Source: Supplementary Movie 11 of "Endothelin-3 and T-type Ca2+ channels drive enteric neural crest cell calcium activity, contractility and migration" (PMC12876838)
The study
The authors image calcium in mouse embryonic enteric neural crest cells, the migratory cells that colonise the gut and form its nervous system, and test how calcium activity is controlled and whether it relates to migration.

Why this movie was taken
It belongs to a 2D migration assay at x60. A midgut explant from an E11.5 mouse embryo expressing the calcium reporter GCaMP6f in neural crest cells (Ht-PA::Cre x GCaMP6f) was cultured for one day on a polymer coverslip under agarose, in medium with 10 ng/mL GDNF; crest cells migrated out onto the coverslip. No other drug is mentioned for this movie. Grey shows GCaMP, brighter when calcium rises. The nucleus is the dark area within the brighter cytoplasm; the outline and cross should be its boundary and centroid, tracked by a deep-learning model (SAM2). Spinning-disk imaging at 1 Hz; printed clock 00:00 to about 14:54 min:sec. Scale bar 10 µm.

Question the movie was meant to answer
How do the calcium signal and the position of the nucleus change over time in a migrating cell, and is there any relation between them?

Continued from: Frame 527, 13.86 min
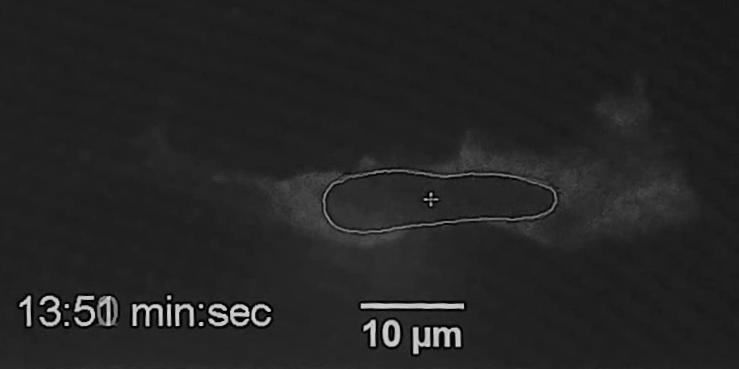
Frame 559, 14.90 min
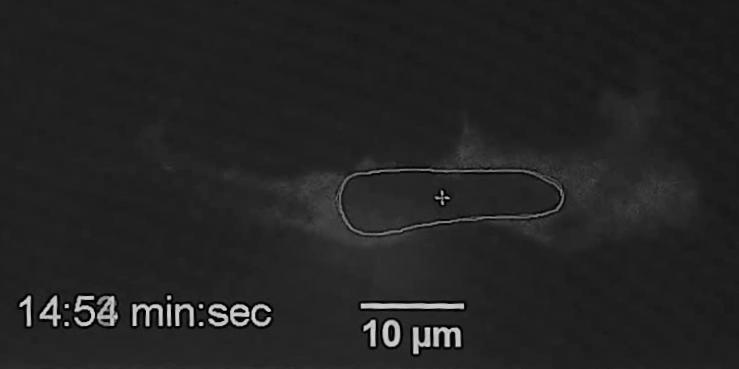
The cell carries its nucleus forward once more while its own calcium stays low. The centroid gains about 1.3 µm in the 40 s after 13:51, then stalls or slips back about 0.3 µm. The rear moves first, mostly by 14:13, whereas the tip advances mainly between 14:23 and 14:32 and later eases back about 0.5 µm. The nucleus ends slightly shorter with its upper indentation flattened, fitting a rear squeeze followed by elastic recoil, though neither force is visible.

The trailing cell fires again: beads light up on the thin strand by 14:23, then the strand and the tail region brighten, peaking near 14:33 and mostly fading by 14:44. The lamella does not follow. This is its sixth transient, after 1:02, 3:27, 6:18, 9:47 and 12:04. At intervals of 2.3 to 3.5 min and never in step with this cell's spikes, it is best read as a neighbour overlapping this cell's rear.

Across the eight spikes, the nucleus gains almost nothing from 6 s before to 2 s after each peak, then on average 0.8 µm in the next 20 s (2.4 µm/min, against 1.5 overall). A similar pause, but no speeding up afterwards, accompanies the neighbour's transients, so the pause may partly be a tracking effect. Most of the travel still occurs outside these windows. Calcium may modulate movement; this single cell cannot show that it drives it.

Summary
This enteric neural crest cell moves its nucleus through a cytoplasmic neck into a leading lamella that is already largely in place. The nuclear centroid travels about 23 µm in 14.9 min, averaging 1.5 µm/min, with pauses and faster phases. The outlined nucleus lengthens from about 16 to 23 µm by 7:28 and is still about 22 µm long at the end, so it deforms as it travels, although about 3 µm of this comes from an abrupt jump of the outline near 3:55.

GCaMP reports eight brief calcium spikes, peaking near 0:27, 2:27, 4:02, 5:50, 7:32, 9:30, 11:13 and 13:41, and no others. Each rises within seconds and largely decays within about 10 s. Front, lamella and, once distinguishable, tail brighten together, probably as one connected cytoplasm. Such spikes fit release from stores or membrane entry followed by pumping, but the source is not visible. Material farther behind has six transients of its own, near 1:02, 3:27, 6:18, 9:47, 12:04 and 14:33, none shared with the lamella, so it is best read as a neighbour in contact. In migrating neurons, calcium transients correlate with movement of the cell body, probably by activating actomyosin (PMC7490296); neither contraction nor adhesion is visible here.

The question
The movie answers this partly. Calcium spikes recur every 96–147 s, while the nucleus advances unevenly throughout. Averaged over the eight spikes, the nucleus barely moves from 6 s before to 2 s after the peak, then gains 0.8 µm in the next 20 s, or 2.4 µm/min, where its mean speed would give 0.5 µm. The quickest advances, about 1.5 µm in 20 s, follow the third and fifth spikes. However, the nucleus waits about 30 s after the sixth, gains only 1 µm in the two minutes after the seventh, and makes almost 3 µm at low calcium between 10:06 and 11:07. The 20 s windows after spikes hold about 28% of the travel in 18% of the time. The relation is therefore present but loose. The pause also appears around the neighbour's transients, when this cell's calcium is flat, so brightening at the edge of the nucleus may hold the tracked outline still; part of the later advance could be the outline recovering. Counted from before the pause, the net gain is only slightly above average. Single steps approach tracking error, and one unperturbed cell cannot show causation.

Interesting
First, the nucleus catches up with the front: the lamella's edge gains only about 5 µm after 2:37, while the gap ahead of the nucleus shrinks from about 30 to 13 µm. This resembles nucleokinesis in migrating neurons, where rear actomyosin and dynein both contribute (PMC7490296). I am fairly sure of the movement, not the mechanism; myosin II or dynein inhibition with labelled nuclei would test it.

Second, the spikes are loosely rhythmic, averaging about 113 s, and the neighbour fires more slowly, every 137–210 s, without locking to them. In the E11.5 gut such activity does not need tetrodotoxin-sensitive sodium channels (PMC11363105). Store refilling or channel recovery within each cell could set the pace. Confidence is moderate, since there are few events from two cells. Traces from many cells, with extracellular calcium removed or SERCA or IP3 receptors blocked, would test it.

Third, the upper process shortens to a spike that stays in place from 7:28 to 14:54 while the nucleus slides past. It may mark a lasting adhesion or a losing branch whose withdrawal helps select direction. The fixed position is fairly clear, the function a guess; imaging paxillin and a membrane marker, then cutting the process by laser, would test it.

